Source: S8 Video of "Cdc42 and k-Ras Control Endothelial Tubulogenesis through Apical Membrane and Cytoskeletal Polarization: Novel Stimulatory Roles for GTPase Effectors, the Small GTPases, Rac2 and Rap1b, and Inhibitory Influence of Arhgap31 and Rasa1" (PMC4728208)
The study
The authors grow human umbilical vein endothelial cells (HUVEC), suspended as single cells in 3D collagen type I gels, in a defined assay in which such cells can assemble into tubes with lumens. They use siRNAs to lower the expression of small GTPases, their effectors and their inactivating proteins (GAPs), and ask what each does in this process.

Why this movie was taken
It is one of a series of real-time movies comparing control siRNA with single or paired siRNAs. Here the cells were treated with two siRNAs together, against Cdc42 and k-Ras. The medium is serum-free with added growth factors (the 'Factors'). Single panel, transmitted light, greyscale, 20X objective, no fluorescent marker; cells lie at different depths, so many are out of focus. Filmed over 72 h; the interval between frames is not stated, and no clock or scale bar is visible in the frames supplied. Playback is 7.7 frames/s.

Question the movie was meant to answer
How do endothelial cells treated with both siRNAs behave in the 3D gel over this period, in shape, movement, contacts with each other and any structures they form?

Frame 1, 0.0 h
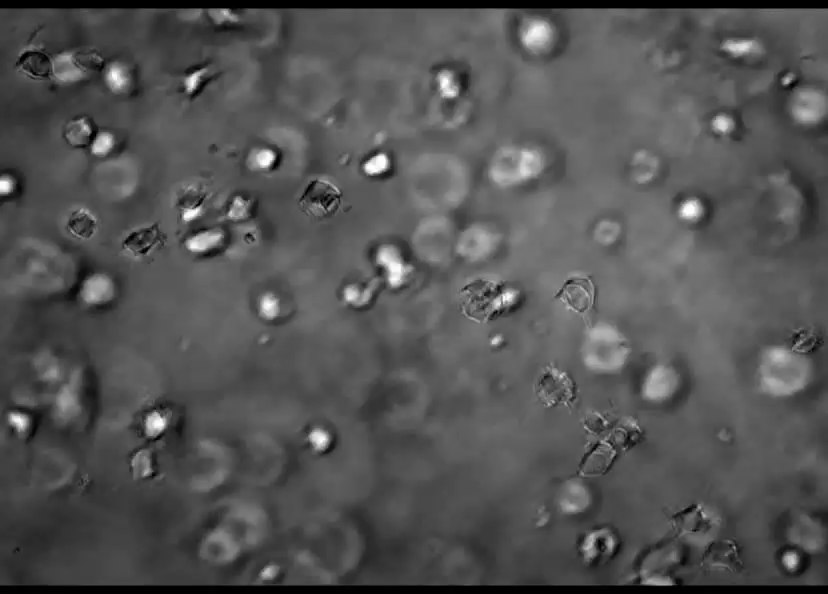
These endothelial cells sit at the starting point of tube assembly: mostly single and rounded, dispersed at different depths in collagen I, with no multicellular tube in view. In other work with this kind of assay, HUVECs grip collagen through α2β1 integrin, and the added growth factors drive them to sprout, invade and join. Membrane-anchored MT1-MMP clears collagen and leaves tunnels, while intracellular vacuoles traffic and fuse to open a shared lumen. Cdc42 works through Pak kinases and polarity proteins to direct the cytoskeleton and vacuole delivery, and k-Ras feeds Raf-MEK-ERK signalling. Lowering both asks whether cells can still make lumens, and whether movement and cell contact fail along with them.

Most cells are compact and highly refractile, as expected of cells that have barely spread. Several in-focus cells already have angular edges and short spikes, so some adhesion and protrusion probably persists, though siRNA leaves residual protein. A few touch in pairs or small groups, and one group in the close-up is joined by a short bridge; these could be chance neighbours from seeding. Some cells show a pale interior inside a thin outline, but without a marker this cannot be called a vacuole or lumen.

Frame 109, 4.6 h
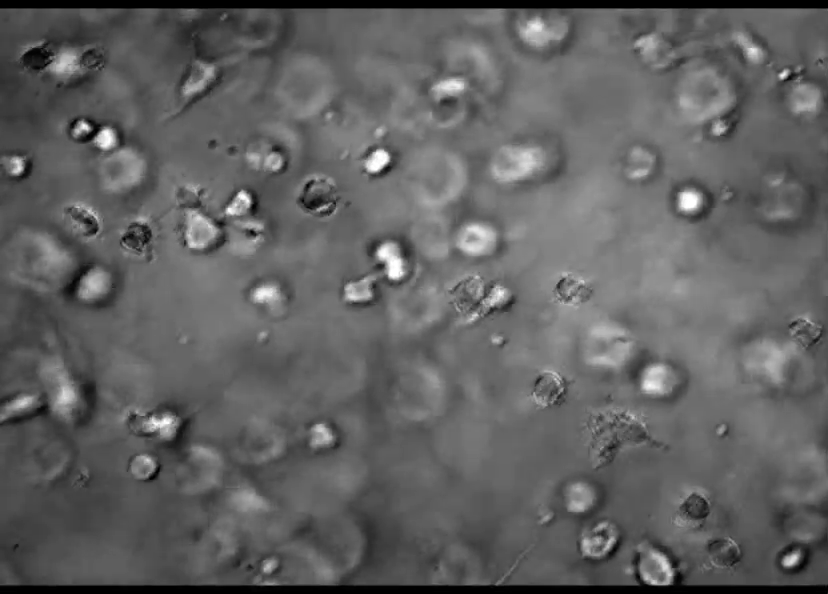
A minority of the cells now protrude into the collagen, but most stay rounded near where they started, so the double knockdown has not abolished motility. One cell near the upper-left edge changes from compact to spindle-shaped with long, tapering processes by 4.6 h. Another at lower left holds a long process from about 1.5 to 4.2 h, then appears rounded by 4.6 h, suggesting fast retraction. Incomplete knockdown, or other GTPases such as Rac1, could still drive actin protrusion in these cells, with adhesion or polarity too weak to hold every extension.

Contacts are also unstable. A cell tethered to the small group at lower right by two thin strands, from about 2.3 to 4.2 h, lets go within minutes and stands apart and round. The group itself loses its distinct cell outlines and becomes a ragged, granular patch, which could be joint spreading or early deterioration. Neighbours at upper left stay clustered and change shape, but no cells align into a cord and no shared lumen is identifiable.

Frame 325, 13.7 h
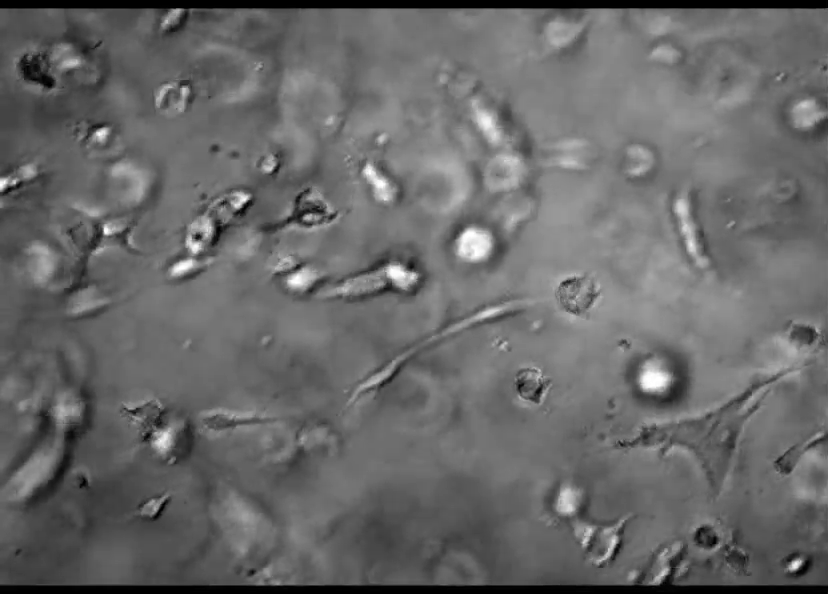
Many cells now polarise, elongate and crawl through the collagen, so these steps survive the double knockdown, though perhaps more slowly: in the companion control movie, cells had already linked into branched chains by 12.6 h. Residual Cdc42 and k-Ras, or Rac1-driven actin with integrin traction, probably power movement here. Near the centre, one member of a touching pair becomes a spindle by 7.6 h, and a very long, thin strand lies there by 13.7 h.

The ragged patch at lower right was spreading, not deteriorating: it elongates, nears a branched neighbour, and by 12.2–13.7 h the two appear joined in a broad, multi-armed structure reaching toward a cell at the right edge. Other contacts fail. A process spanning to the upper-left cluster at 7.6–10.6 h is gone by 12.2 h, and a spindle separates from the lower-left cluster by 13.7 h.

Several cells stay round, so the response is uneven. Thick, elongated profiles at the left edge and upper centre are too defocused to show a lumen; elongation and joining alone do not demonstrate tube formation.

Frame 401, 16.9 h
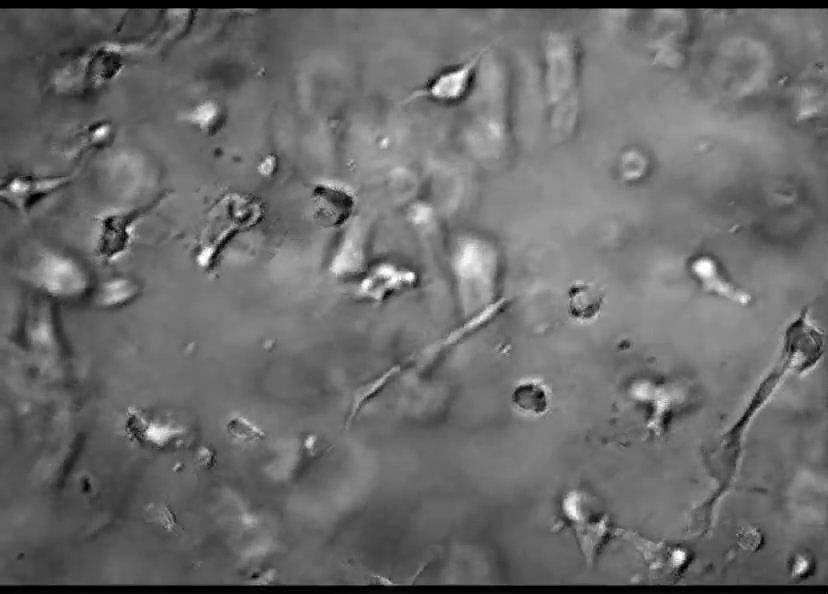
These cells are remodelling faster than they are building: they extend, contract and exchange contacts, but few shapes last. The broad multi-armed structure at lower right withdraws its left arm between about 14.7 and 15.3 h and narrows into a strand running from the rounded right-edge cell toward the lower group. Losing adhesion on one side while actomyosin contracts would produce this. The strand persists but thins markedly near that cell by 16.4 h, and the images cannot settle whether it is one cell or several.

Late starters are still activating. The bright round cell above the long central strand sends a broad process toward it from 14.7–15.3 h, and a round cell at right becomes lobed by 16.4–16.9 h, so earlier rounding was not permanent arrest. Meanwhile, the elongated member of the central pair shortens into a ragged, compact cell, and the upper-right spindle becomes a teardrop.

Two lower-right cells gain a thin bridge by 16.4 h. The paired edges on some defocused processes could be optical; no lumen is identifiable.

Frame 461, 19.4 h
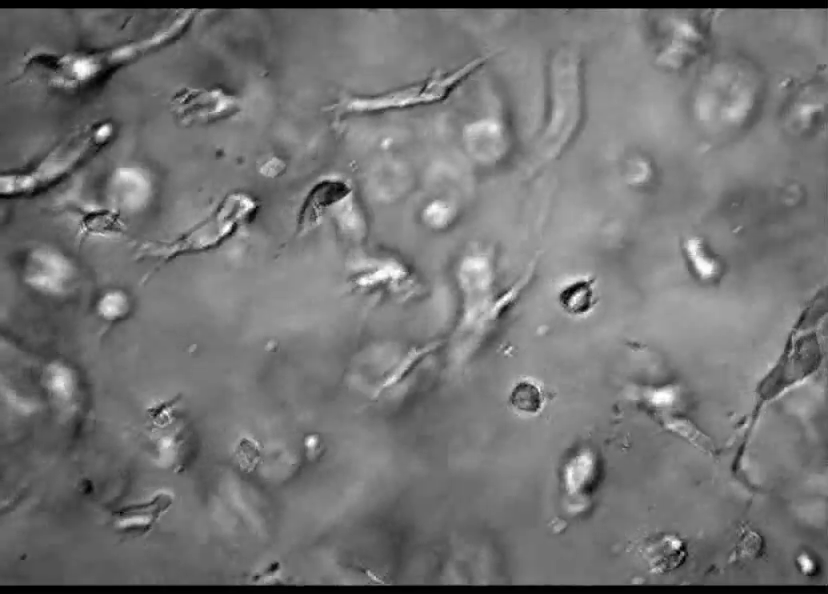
The cells keep polarising, but adhesion still does not hold their connections. The upper teardrop cell starts with a thin process at each end; it draws in the right-hand one by 17.3–17.7 h while the left one lengthens, then re-extends to the right and becomes a long two-ended spindle by 19.0 h. Swapping its dominant end this quickly, along much the same line, suggests that actin protrusion and collagen traction work, probably through residual protein or Rac1, while front-rear polarity is less stable. A cell to its lower left also lengthens, toward a smaller neighbour.

The lower-right bridge persists to about 18.2 h and is gone by 18.6 h; both cells then shorten and compact, as expected when contraction outlasts adhesion. The right-edge strand draws its mass upward, leaving a thin tail. Near that tail the formerly lobed cell extends a process by 19.0–19.4 h, so a new contact may be forming as another fails. The long central strand now looks like two segments, through separation or loss of focus.

At the left edge, a thick elongated body reaches the small bright cell by 19.4 h. Its paired edges do not establish a lumen.

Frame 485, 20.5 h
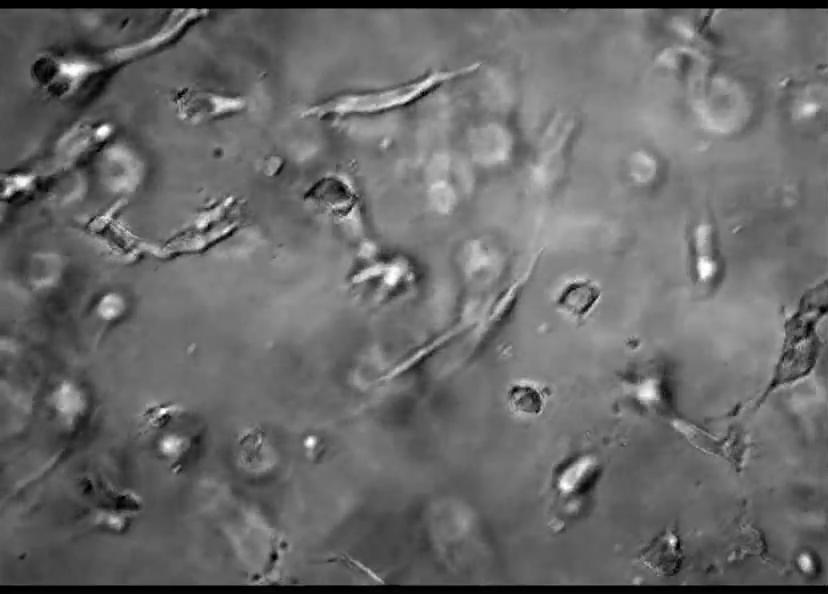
Contact-making outpaces contact loss over this hour, so the cells can still find and attach to a neighbour after the double knockdown. Left of centre, the small spread cell and the lengthening cell beside it close their gap by about 19.8–19.9 h and form a continuous curved chain by 20.5 h. The small cell enlarges as they meet, while its partner's rounded far end becomes ragged and forked. Traction through collagen probably draws them together, with cadherin junctions perhaps following, though neither is visible here.

At right, the lobed cell's process reaches the edge cell's tail, frays into several short extensions and appears to touch it, as the edge cell shortens and becomes knobbly. The central strand now looks more like two spindles overlapping side by side than one strand that broke.

Retraction continues: an elongated lower-left cell collapses by 19.8 h. Joining here is end-to-end, with no identifiable shared lumen.

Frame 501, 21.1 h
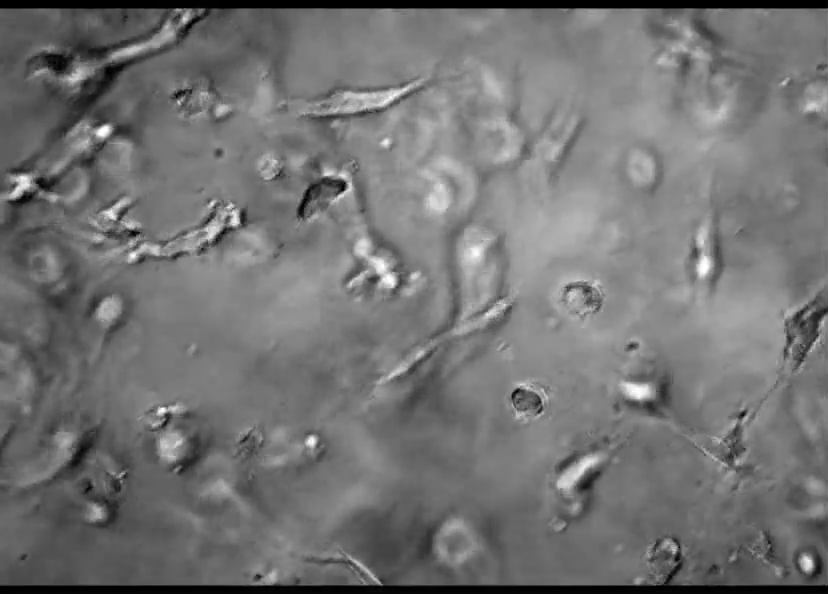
The new contacts survive this half hour under pull, so the knockdown cells can hold a junction at least briefly. At right, the lobed cell's process thins to a straight, taut-looking thread as the edge cell draws its body upward, yet both still converge on a small angular knot. Actomyosin tension balanced by adhesion would look like this. The curved chain left of centre also stays joined, and its left-hand cell sends out a long, thin process by about 20.8 h, which frays by 21.1 h.

The upper spindle crawls rather than just changing shape: its left tip advances first, until about 20.8 h, then its right tip withdraws. That order suggests coordinated front-rear polarity, firmer than its earlier swap of ends implied.

The central spindles lose their upper tip within minutes, while the cell above lengthens downward and seems to meet them. Its pale interior and paired edges are out of focus, so no lumen can be claimed.

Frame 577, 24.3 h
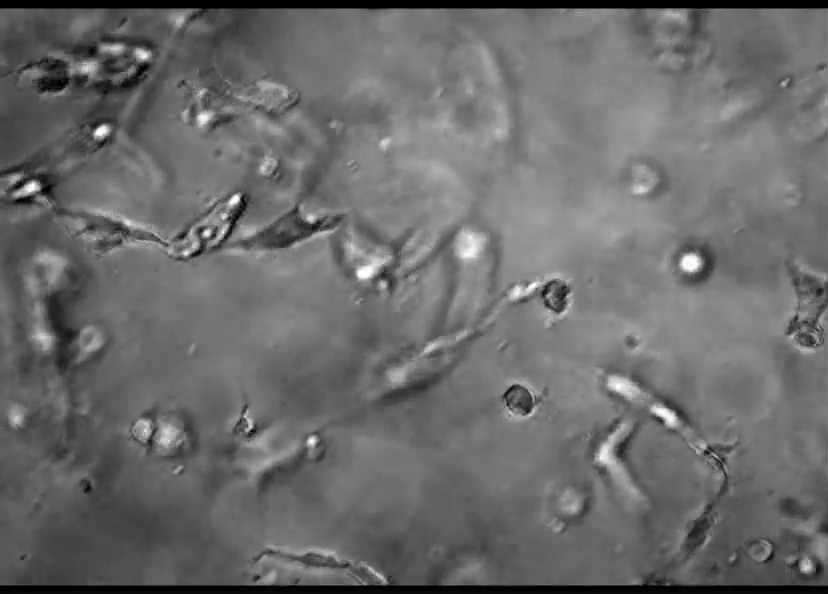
The knockdown cells are now linking separate contacts into a multicellular cord, a step beyond pairwise joining. The left-edge cell sends a process toward the curved chain from about 22.2 h and seems to meet it by 23.8-24.3 h. On the chain's other side, the dark cell reaches over and becomes a tapered link toward the central group. Probably actin protrusion finds the neighbour, then traction along collagen straightens the line. The chain's right-hand member shows rounded pale profiles by 24.3 h; these could be vacuoles, but without a marker this stays a guess.

Partners are also swapped. The edge cell lets go of the knot by about 21.7 h and compacts, while a cell from below extends to the same knot and becomes a spindle in line with the lengthened lobed cell. The central strand broadens and reaches a round cell on its right by 24.3 h.

Instability persists: the upper spindle meets its small neighbour, then shortens, and a slim cell at right rounds up by 22.2 h, from detachment, division or injury. No shared lumen is identifiable.

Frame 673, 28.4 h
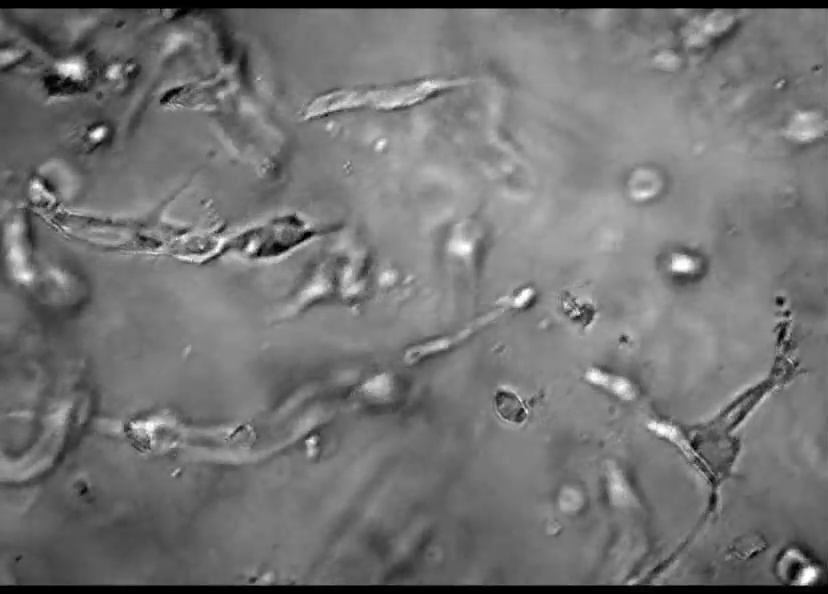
The knockdown cells are consolidating weak links into thicker, multicellular cords, and a branch point has formed. In the cord left of centre, the dark end cell lets go by 25.0 h, rejoins by 25.7 h, and the vesiculated middle cell then flattens into line with its neighbours. From 25.7 h the left member shows a long, pale space between sharp edges; it flattens out of view at about 27.8–28.1 h and is open again at 28.4 h. This is the best lumen candidate so far, but it does not stay open, and a large vacuole or two cells lying side by side could look the same.

At right, the edge cell sends a process to the knot by about 27.0 h, then moves its body there by 28.4 h, leaving a beaded trailing end: protrusion, attachment, then contraction. Lower-left cells join the central strand in a long curved band, whose paired edges are too defocused to prove a lumen.

Losses continue. The round cell touched by the central strand separates by 25.0 h and shrivels, probably dying, while an upper cell leaves its partner and crawls away as a spindle.

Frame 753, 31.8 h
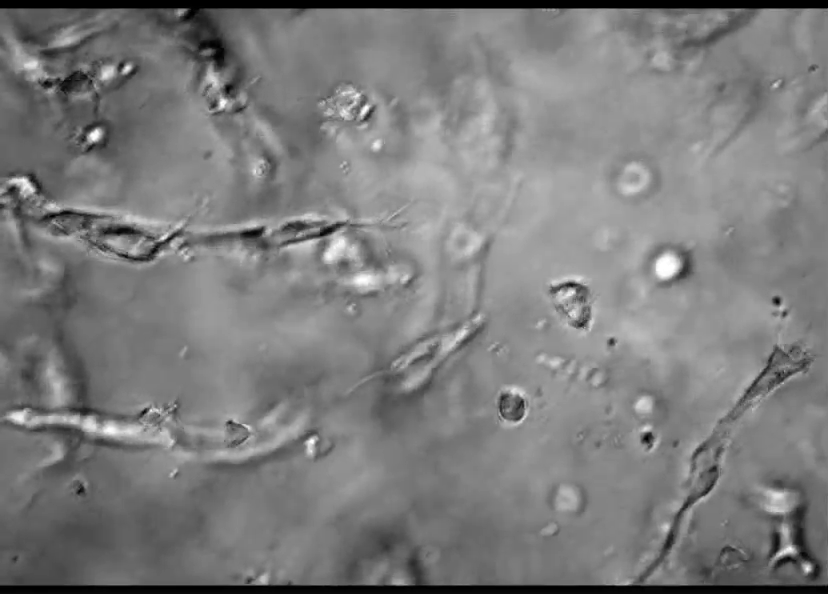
The knockdown cells can still join, but they cannot yet hold an architecture: cords simplify and rearrange rather than maturing. In the left-hand cord, the pale space widens to about 29.2 h, then collapses by 29.5 h as cells slide past each other; a second sharp-edged space opens from about 30.3 h and is largest near 31.6 h. The 28.4 h lumen candidate therefore did not last. A stable lumen probably needs sustained polarity and vacuole delivery, but shifting overlap or a single vacuole fits too. The cord's end cell forks, then stretches forward with fine branched processes.

At right, the branch point resolves into one straight cord by 30.6 h. A cell on the lost arm moves toward the knot, leaving beaded remnants, probably torn retraction fibres or blebs. The central strand loses the long band by 30.6 h, compacts, and seems to meet the cell above.

The upper spindle rounds into a granular body, from retraction or death. The shrivelled cell near the central strand re-expands with an angular outline, weakening my earlier reading that it was dying, while a round lower-right cell elongates.

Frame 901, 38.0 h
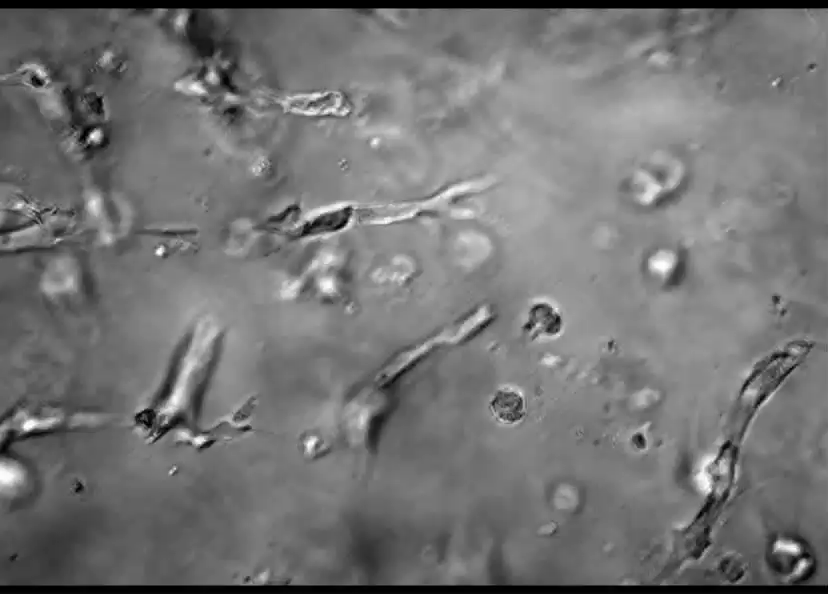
The knockdown cells keep generating force and new protrusions, but their cords still come apart under tension. The left-hand cord loses its sharp-edged space by 33.8 h. Its end cell meanwhile shows a long, pale gap between parallel edges from about 32.1 to 33.4 h, also lost by 33.9 h, so lumen candidates keep opening and closing. Smaller pale profiles follow at 34.9 and 36.4–36.9 h; all could be vacuoles or folds between overlapping cells. The cord's middle draws out to a thread by 36.4 h and parts by 37.4 h, as cells bunch at the left edge while the other end extends away. Opposing traction on a weak junction would do this.

In the lower-left band, the far end pulls back into a small knot, which from about 34.9 h sends out a thick new branch, long by 37.0 h. Its paired edges are defocused, so no lumen can be claimed.

Repair continues too: the right cord shortens, separates from its lower cell from about 35.4 to 36.0 h and is bridged again by 36.4 h, then thickens around a rounded cell in the gap. The granular upper cell stretches into a spindle by 36.0 h, so it had retracted, not died; it then shortens toward its left neighbour. Beside the central spindle, a cell repeatedly changes outline while barely moving, probably blebbing without firm adhesion.

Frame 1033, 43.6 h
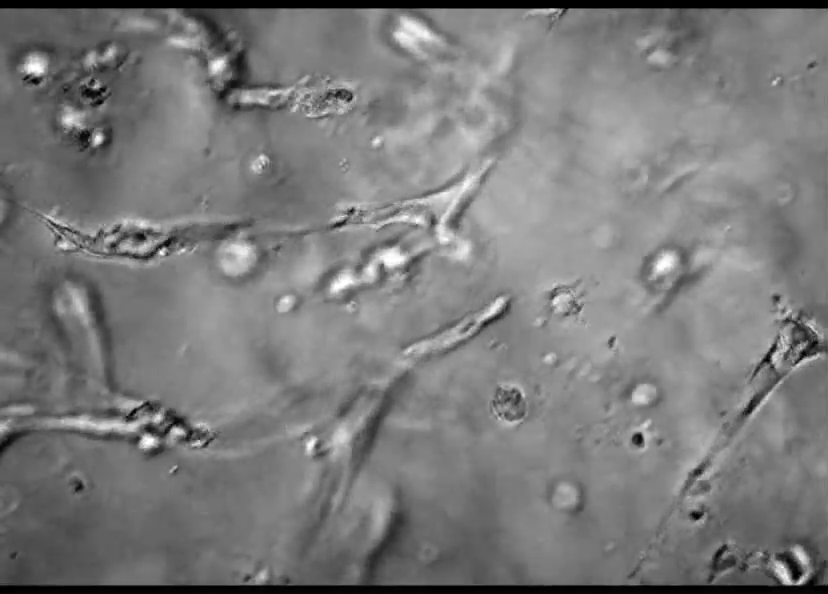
The knockdown cells repeat the cycle of joining, pulling apart and reconnecting, so repair still works while stability does not. In the broken left-hand cord, the compact cell at the left edge sends out a process by 40.8 h, moves toward its former neighbour and spans the gap with a thread by 43.6 h. The neighbour's far end has meanwhile spread into a fork. Rac1-driven protrusion and traction along collagen could re-form this link, although the thread may only overlap in depth.

The thick branch from the lower-left knot narrows by 39.9 h and is gone by 41.7 h, another elongated structure that did not last. Faint, curved strands then run from the knot toward the central spindle; these could be thin processes or collagen pulled into line. The spindle's lower partner detaches, rounds up by 40.8 h, then elongates and rejoins as a forked strand by 43.6 h. Its rounding was therefore reversible.

The upper cell lengthens around a long, sharp-edged pale space, clear at 41.3–41.7 h, which narrows at 42.2 h and is closed by 42.7 h; the cell then recoils. A vacuole, a failed lumen or simply a flattened cell body would look alike. The right cord gathers its mass at the upper end, leaving a thin tail. No lasting lumen is identifiable.

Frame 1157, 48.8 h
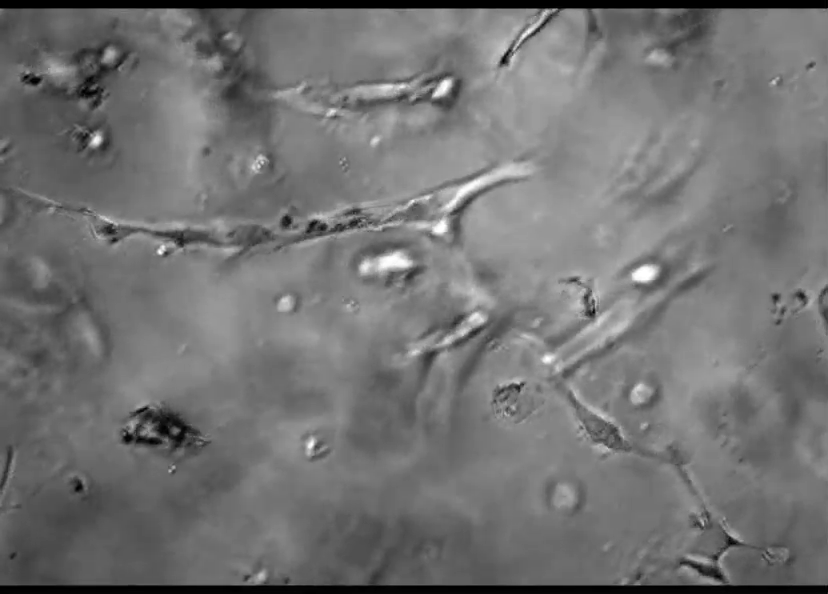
The knockdown cells now rebuild a torn cord into the most continuous one so far, while dismantling others. In the left-hand cord, the thread across the gap darkens at 44.5 h and cell bodies fill it by 45.3 h, so it was probably a real contact rather than overlap in depth. As mass moves inward, the edge-side cell parts from the cord, then a thin strand rejoins it at about 46.0 h. By 48.8 h the cord stretches from the left edge to a fork whose upper arm lengthens. Traction along the bridge, perhaps stabilised by cadherins, would explain this. Angular, sharp-edged pale spaces open inside it at about 45.6–46.5 h and close by 47.0 h; they could be brief lumens, vacuoles or gaps between overlapping cells, and no continuous lumen is identifiable.

The old right-hand cord fails: its connection is lost by 45.3 h as its upper end recoils to the edge. The lower cells extend in a new direction, forming a thin chain that seems to reach a thick, defocused spindle by 48.8 h. The upper cell joins a descending neighbour by about 46.8 h and separates by 47.5 h. The lower-left band loses its edge attachment and compacts into a ragged clump, from contraction or deterioration.

